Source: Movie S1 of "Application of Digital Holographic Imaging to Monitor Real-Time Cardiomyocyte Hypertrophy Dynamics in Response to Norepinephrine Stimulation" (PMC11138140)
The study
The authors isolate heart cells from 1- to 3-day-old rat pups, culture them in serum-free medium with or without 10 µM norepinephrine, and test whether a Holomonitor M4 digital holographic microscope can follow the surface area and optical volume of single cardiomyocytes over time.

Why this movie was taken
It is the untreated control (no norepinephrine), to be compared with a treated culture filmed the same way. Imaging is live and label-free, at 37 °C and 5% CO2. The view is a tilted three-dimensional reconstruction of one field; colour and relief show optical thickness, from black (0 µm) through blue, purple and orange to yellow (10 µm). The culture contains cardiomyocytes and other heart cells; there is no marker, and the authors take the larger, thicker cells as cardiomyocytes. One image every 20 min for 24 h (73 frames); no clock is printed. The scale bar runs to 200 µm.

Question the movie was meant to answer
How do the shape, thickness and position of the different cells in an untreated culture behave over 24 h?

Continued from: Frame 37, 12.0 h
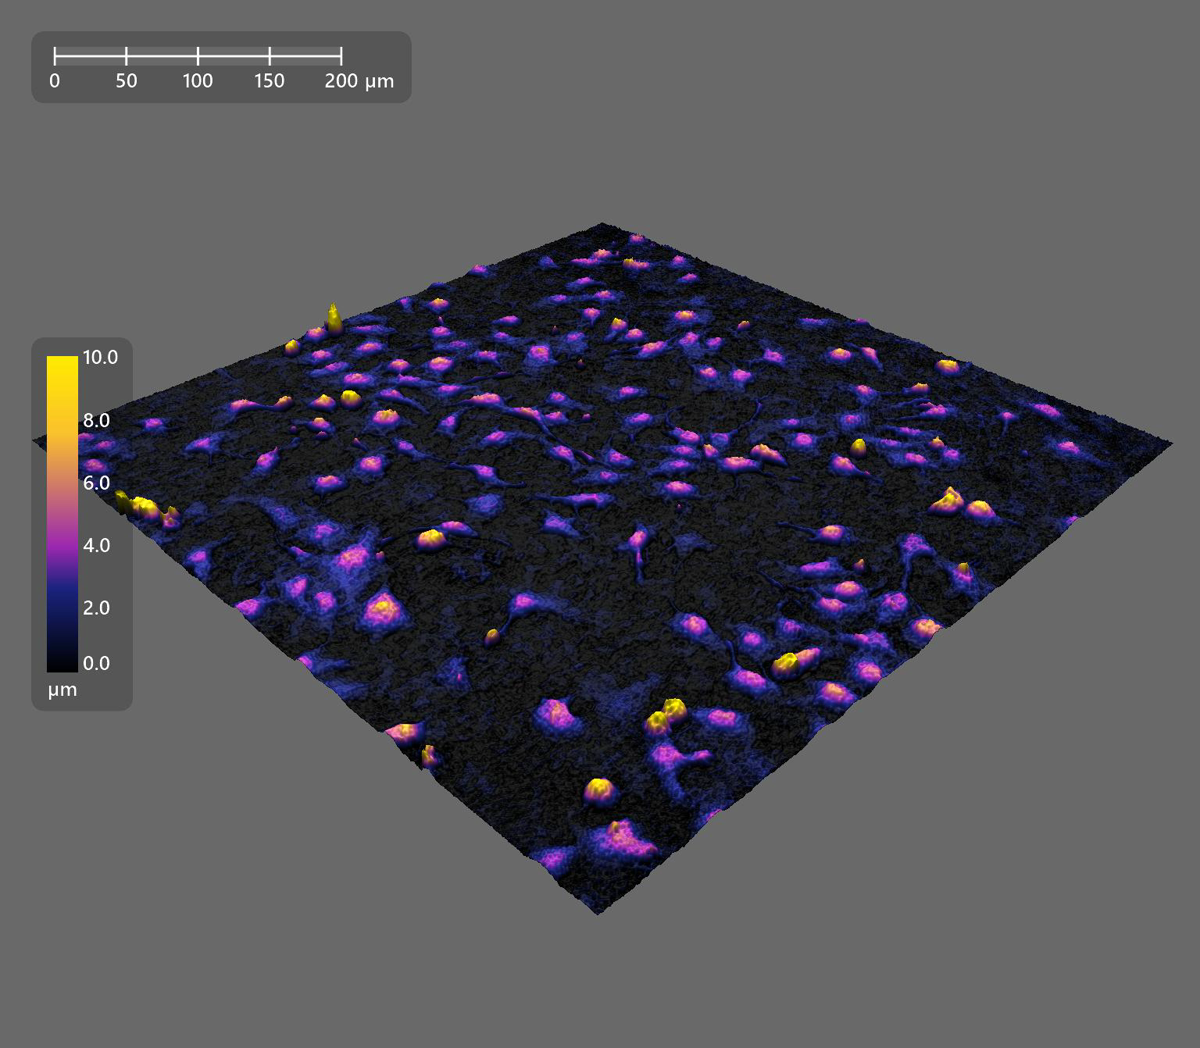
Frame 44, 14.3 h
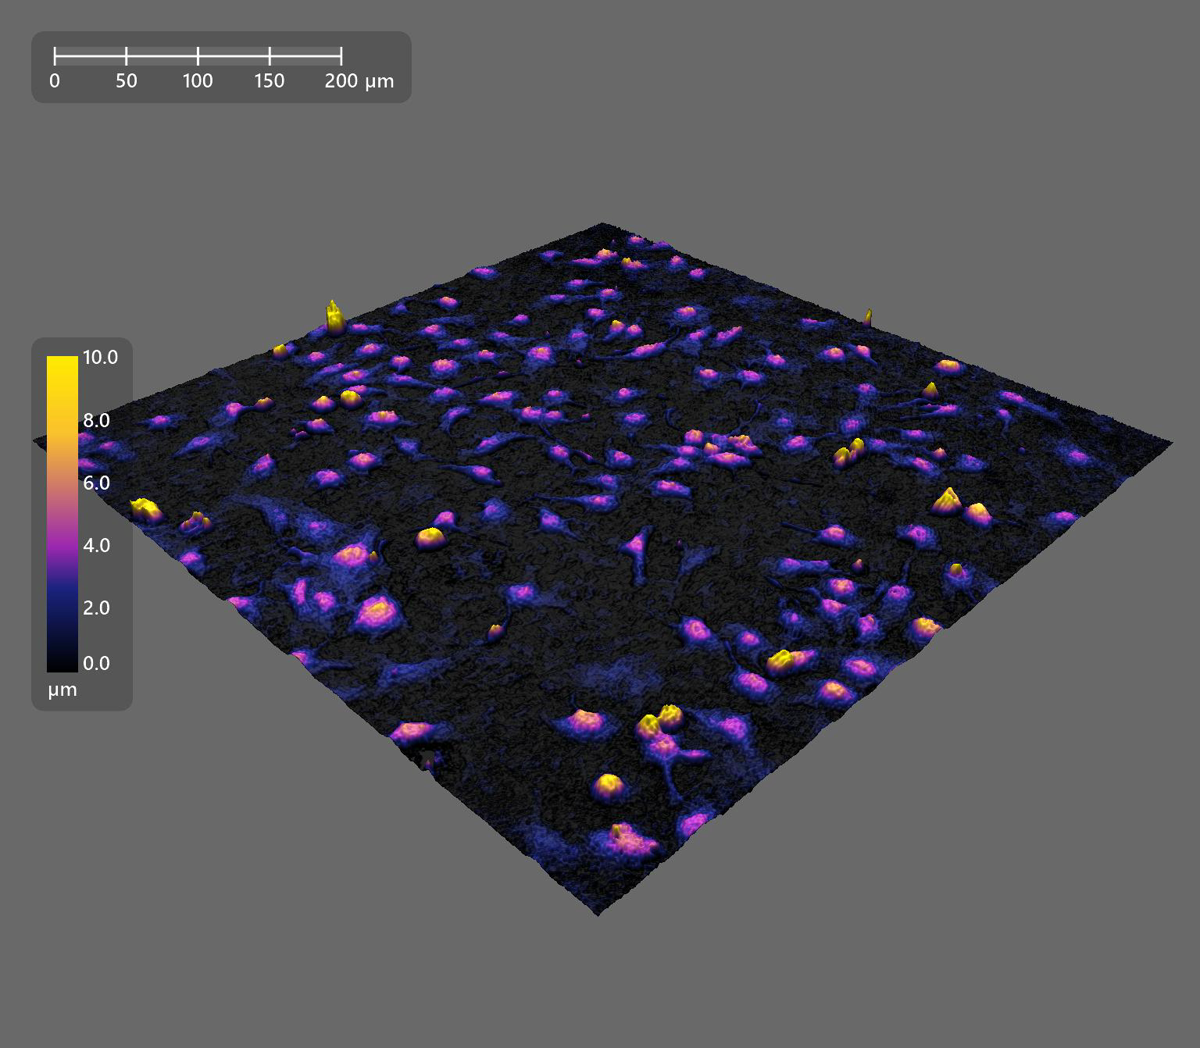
The culture keeps remodelling without added norepinephrine, and rounding now involves a second cell beside the tall dome in the crowded region. A spread neighbour with a tail still occupies this second position at 13.0 h, and by 13.3 h a second dense body stands there instead. Its rounding within 20 min, probably through adhesion loss and cortical contraction, explains the pair better than division of the dome, though mitosis is not excluded. It then shows several shifting lobes, which may be blebs, so dying is possible. Nearby, four or more cells draw together into a tighter, taller cluster by 14.0 h.

The flat cell that left the dense body continues away and stretches into a long, thin band by 13.3–13.7 h, and the very thin triangular cell beside the central spindle re-elongates by 13.7 h; both probably regained a dominant protrusive axis. The former teardrop cell shifts about a body width back toward the thick pair while growing taller, suggesting its cytoplasm gathered centrally during crawling. A thin near-corner cell spreads almost to the detection limit. The thick pair holds its orientation, while the broad-edged neighbour touching it narrows one edge into a process.

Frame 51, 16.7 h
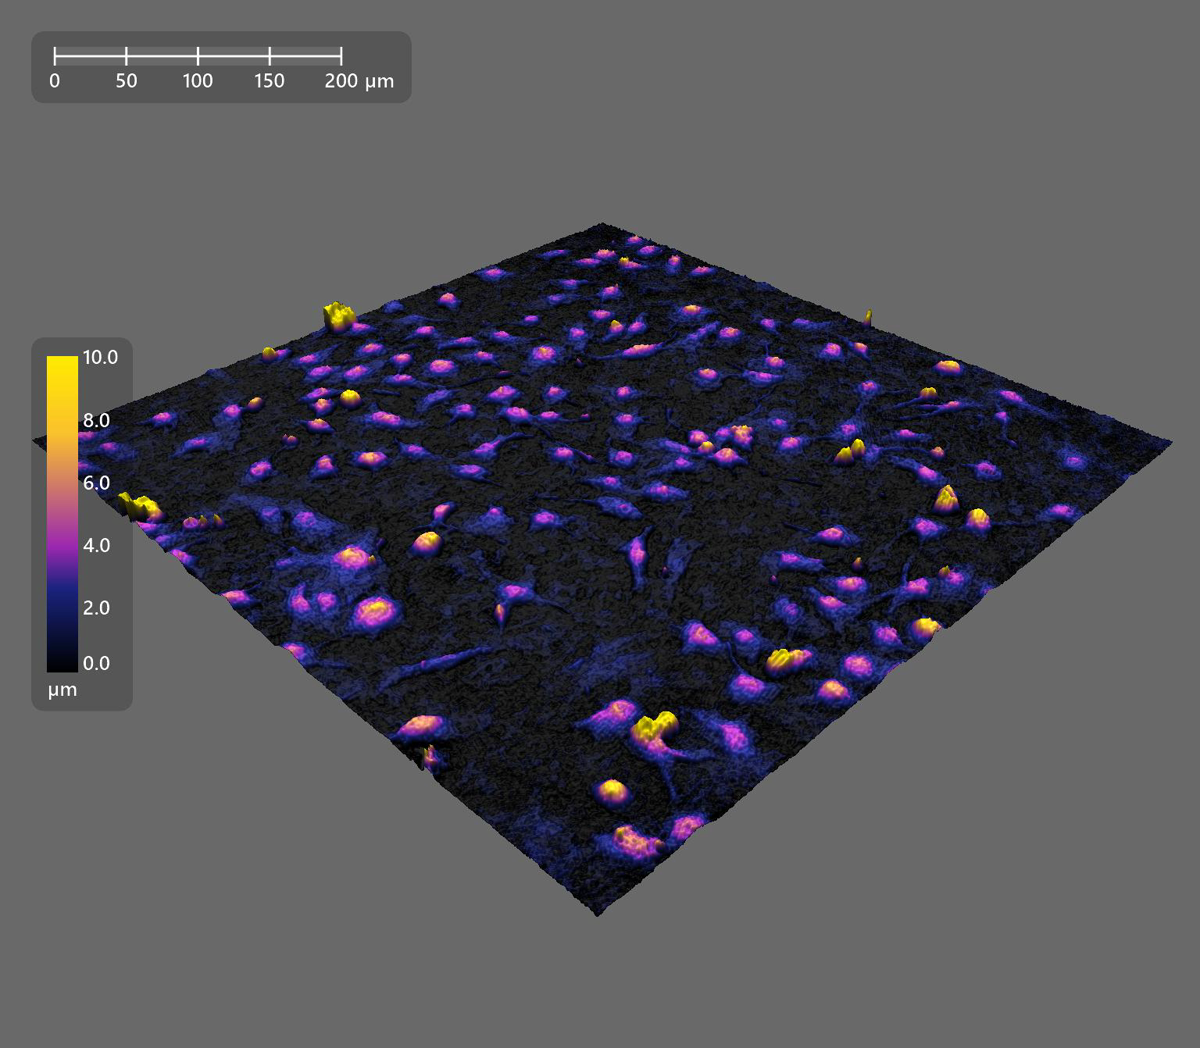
The spindle that carries the dense body is now hauling it in. Their separation, steady until about 14.3 h, falls from some 35 µm to about 20 µm by 16.7 h, while the spindle's body stays nearly in place and the dense body comes to lie close against it. This confirms the spindle holds the tether. Actomyosin contraction along the process probably supplies the pull, and the passive passenger, which never respreads, still looks dead or dying. Whether engulfment follows cannot be judged yet.

Beside the thick pair, the former teardrop cell closes most of the remaining gap and loses some height, consistent with spreading along its path. The pair stays tall but packs more tightly over the branched cell it touches. The long, thin band moves into open substrate and slims into a spindle, so its polarity has persisted for hours.

In the crowded region the two neighbouring rounded cells stay compact and thick. One keeps changing its lobes but spreads no thin margin, so neither has clearly re-adhered, and blebbing or slow death is a fair guess. The dome near the near corner stays round at 8–9 µm without daughters, which argues against mitosis.

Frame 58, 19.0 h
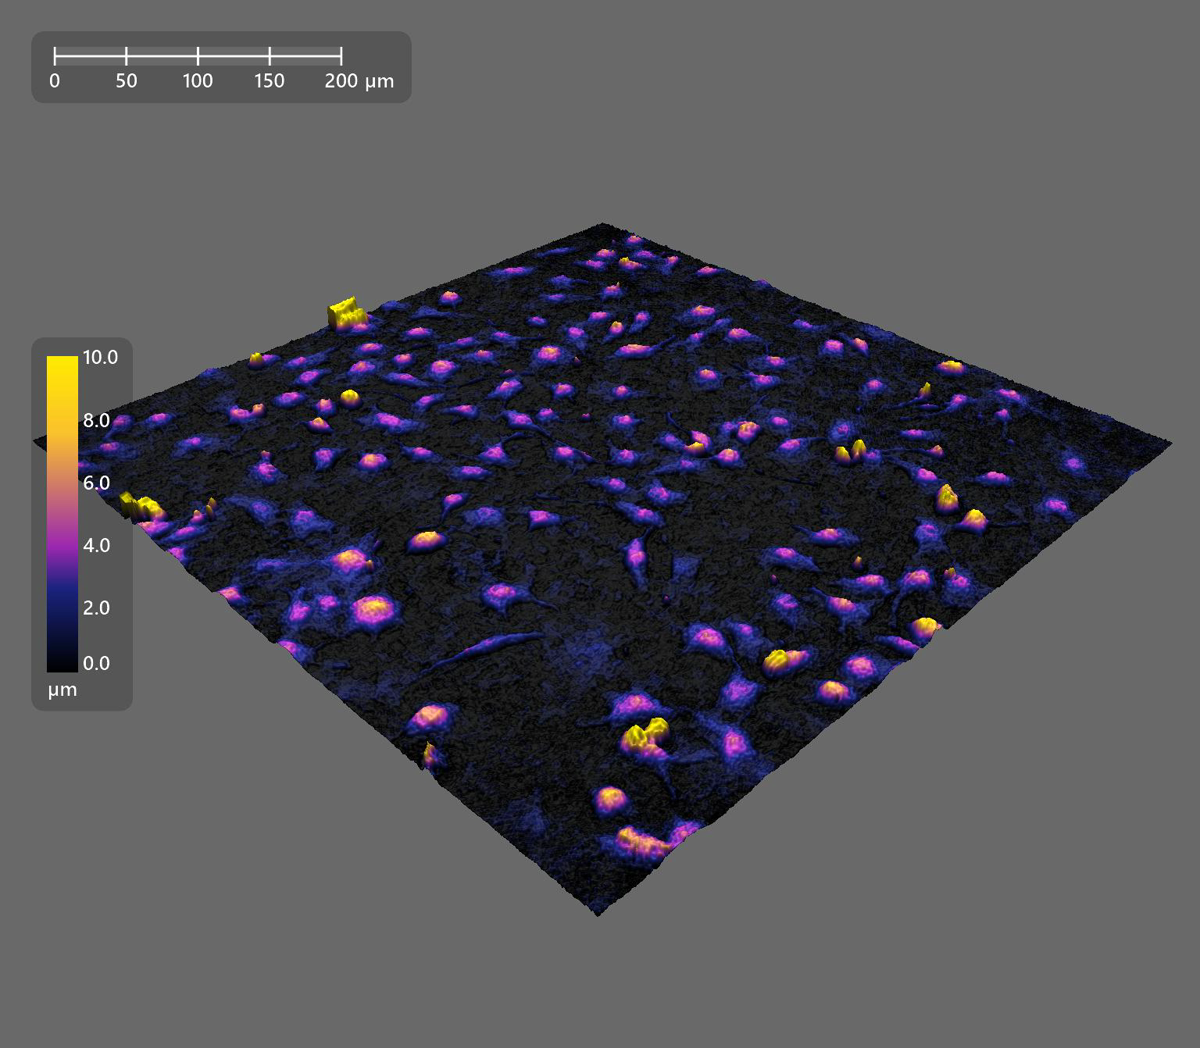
The spindle in the sparse area has now probably engulfed the dense body it hauled in. The body is still a distinct lump at the cell's edge at 17.3 h, but by 18.0 h it has merged into the cell's outline. The part of the cell thicker than 3 µm grows from about 140 µm² before contact to about 220 µm² at 18.3 h, which fits addition of the passenger's mass, and the spindle is a broader, plump cell with short processes through 19.0 h. Actin-driven membrane wrapping would explain this. In other work cardiac myofibroblasts, more than unactivated fibroblasts, engulf dead cells (PMC8306806), so this could be an activated fibroblast or a macrophage. However, the body could also lie on top of the cell or have flattened against it.

The long, thin cell did not keep its elongated shape as steadily as I suggested: it shortens to a small patch by 18.0 h, then stretches back into a slender spindle along a similar axis, with its body farther into open substrate. The very thin cell beside the central spindle opens into a triangle by 18.0 h and shrinks by 19.0 h.

The near-corner dome lowers slightly late on, perhaps regaining adhesion. The thick pair stays tall and together.

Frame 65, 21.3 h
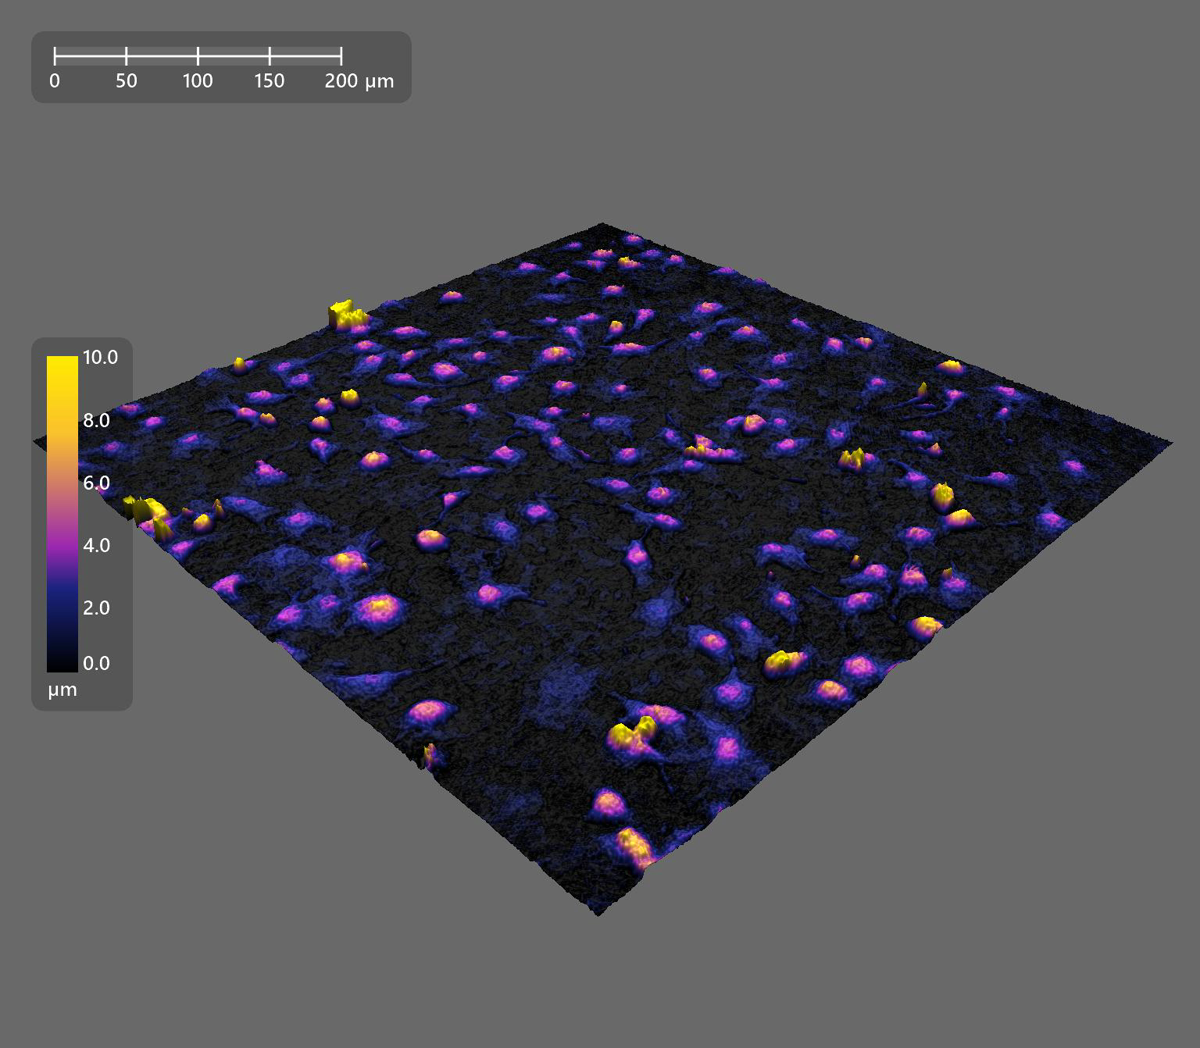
The long, thin cell now completes a sustained crawl across open substrate, reaching the near-left edge, tens of micrometres away. It remains a slender spindle until 19.7 h, then broadens at the front by 20.0 h and trails a tapering tail by 21.3 h. A widening lamellipodium probably leads while actomyosin retracts the rear. The thin cell beside the central spindle also shifts and gathers into a compact patch, and that spindle shortens its tail.

The cell that approached the thick pair slides past behind it rather than joining it. The pair stays at about 10 µm with its lobes slightly more splayed.

Rounding still goes both ways: the near-corner dome keeps lowering, supporting regained adhesion, while the elongated cell nearest the corner draws into a taller, more compact mass and has reoriented. The probable engulfing spindle remains compact, and its dense passenger does not reappear, which fits uptake without proving it.

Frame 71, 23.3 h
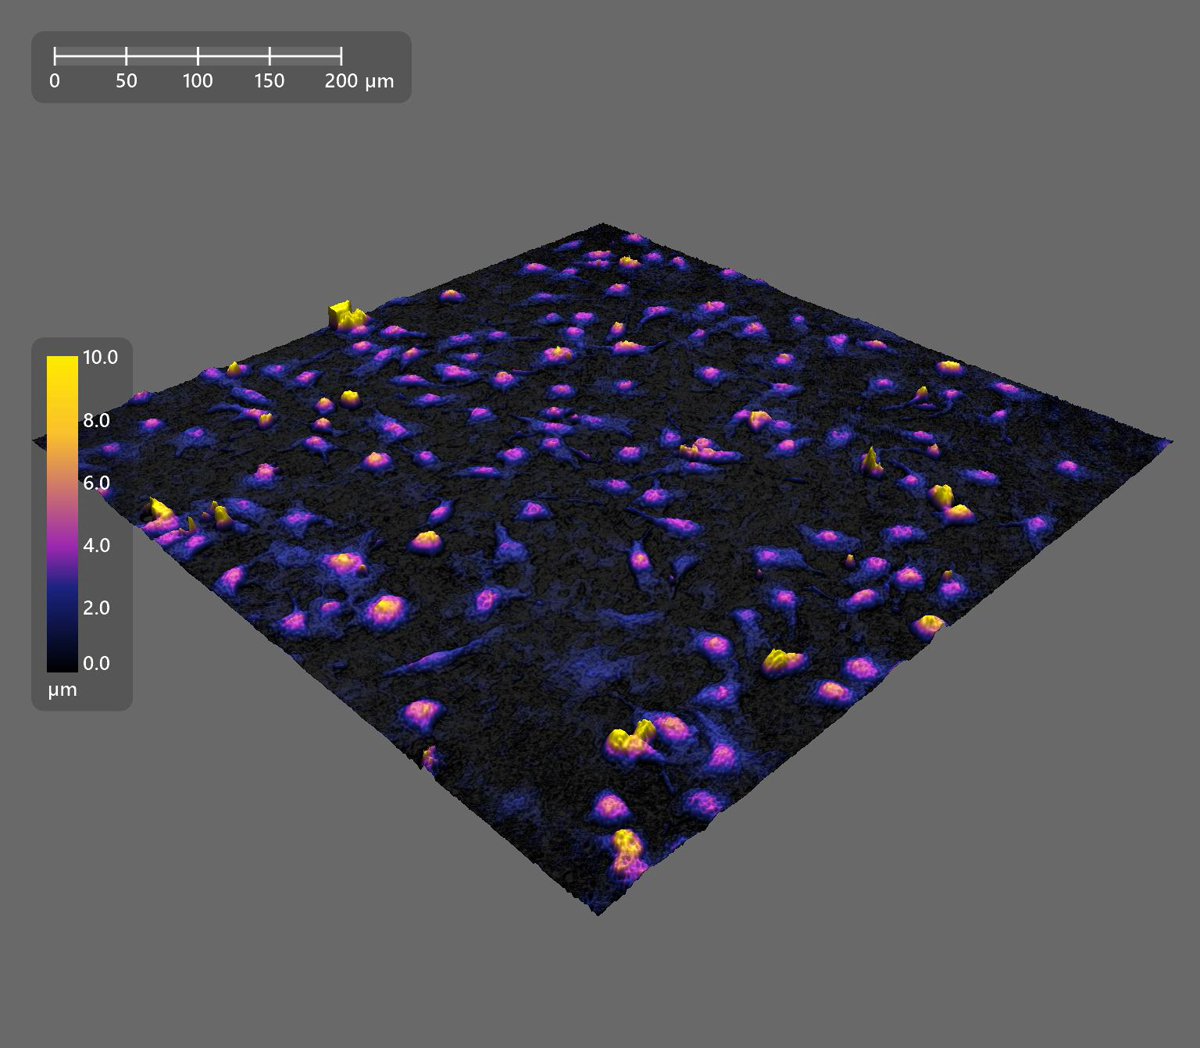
A non-muscle cell probably divides here, the movie's first convincing case. A very thin, spread cell in the sparse area is still flat at 22.3 h. By 22.7 h a compact, much thicker two-lobed body stands in its place, and by 23.0 h this has become two thin cells, separating along the line of the two lobes and still apart at 23.3 h. That sequence fits mitotic rounding, pinching by an actomyosin ring, then respreading as daughters rebuild integrin adhesions. Its speed contrasts with the domes that stayed round for hours without daughters. Some cells can therefore cycle without serum or norepinephrine, and brief height reflects rounding, not muscle identity. Chromosomes are not visible, so contraction followed by fragmentation remains a weaker alternative.

The long, thin cell reverses, leaving the near-left edge along its former tail, so its crawl was less persistent than I described. The thick pair holds, while the cell behind it becomes plumper and more compact.

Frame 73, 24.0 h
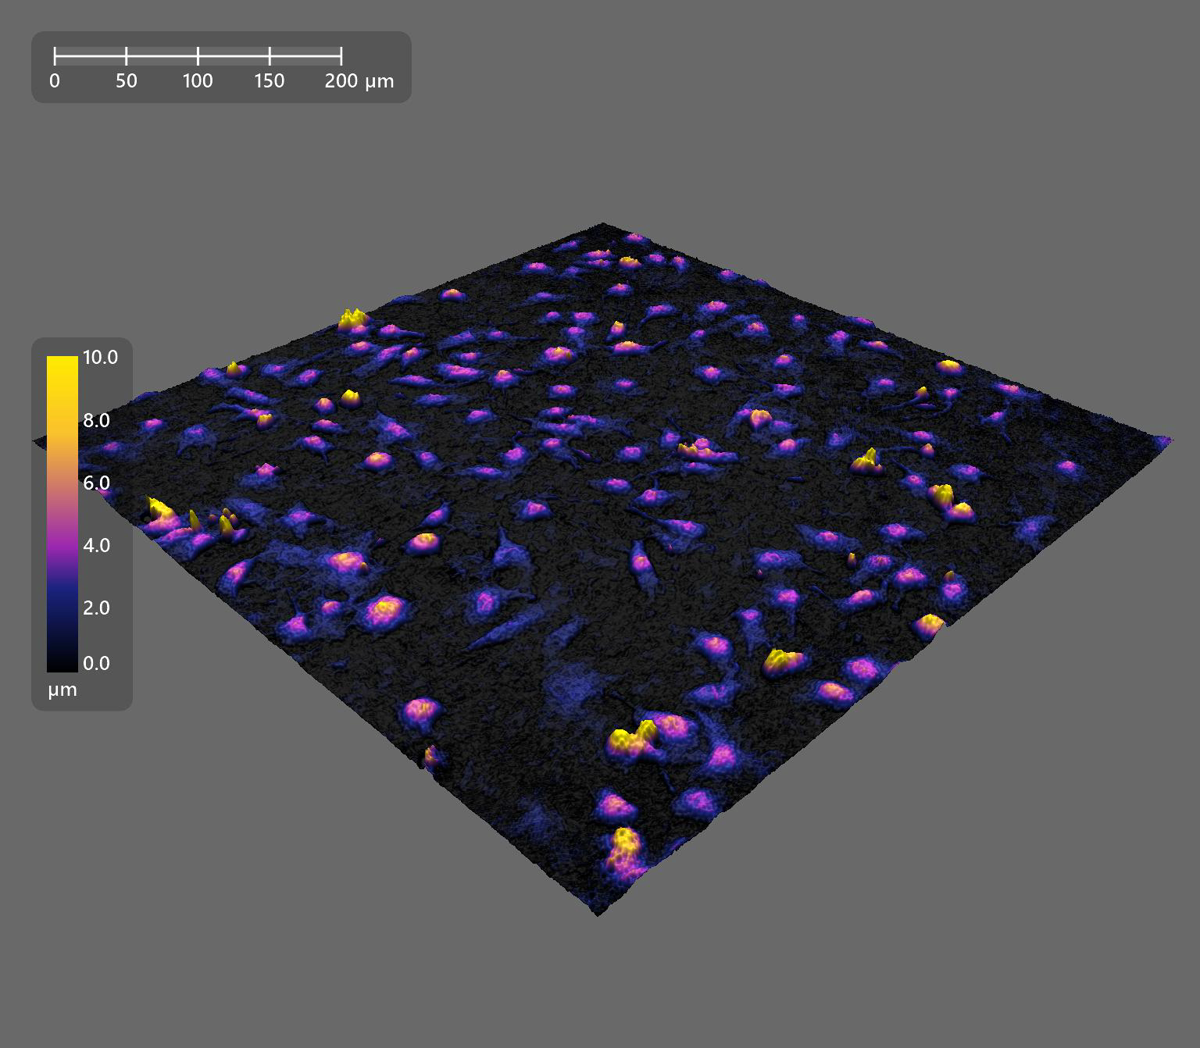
The two probable daughter cells keep moving apart, which strengthens the case for division. The nearer one, a thin band at 23.3 h, shortens to a patch at 23.7 h and re-elongates by 24.0 h nearly parallel to the long, thin cell, perhaps guided by it or by chance. The other, a small thin triangle beside the central spindle, slides away behind that spindle and by 24.0 h lies against another cell, where its outline becomes hard to separate. Both stay thin and spread, so neither is fragmenting. Crawling soon after cytokinesis suggests they rebuilt adhesions and actin fronts quickly. The long, thin cell keeps retreating from the near-left edge, shortening and broadening; its rear adhesions are probably releasing while a wider front forms.

In the crowded region, the two rounded cells now form one jagged mass that still exceeds the scale. It broadens by 24.0 h but shows no thin margin, so re-adhesion is not supported. The thick pair stays tall and in contact. Near the corner, the former dome is down to about 5.5 µm, while its neighbour stands near 9 µm.

Over 24 h, thin non-muscle-like cells change shape and position most, while several thick bodies persist. Without a muscle marker, thickness cannot separate cardiomyocytes from rounded cells.

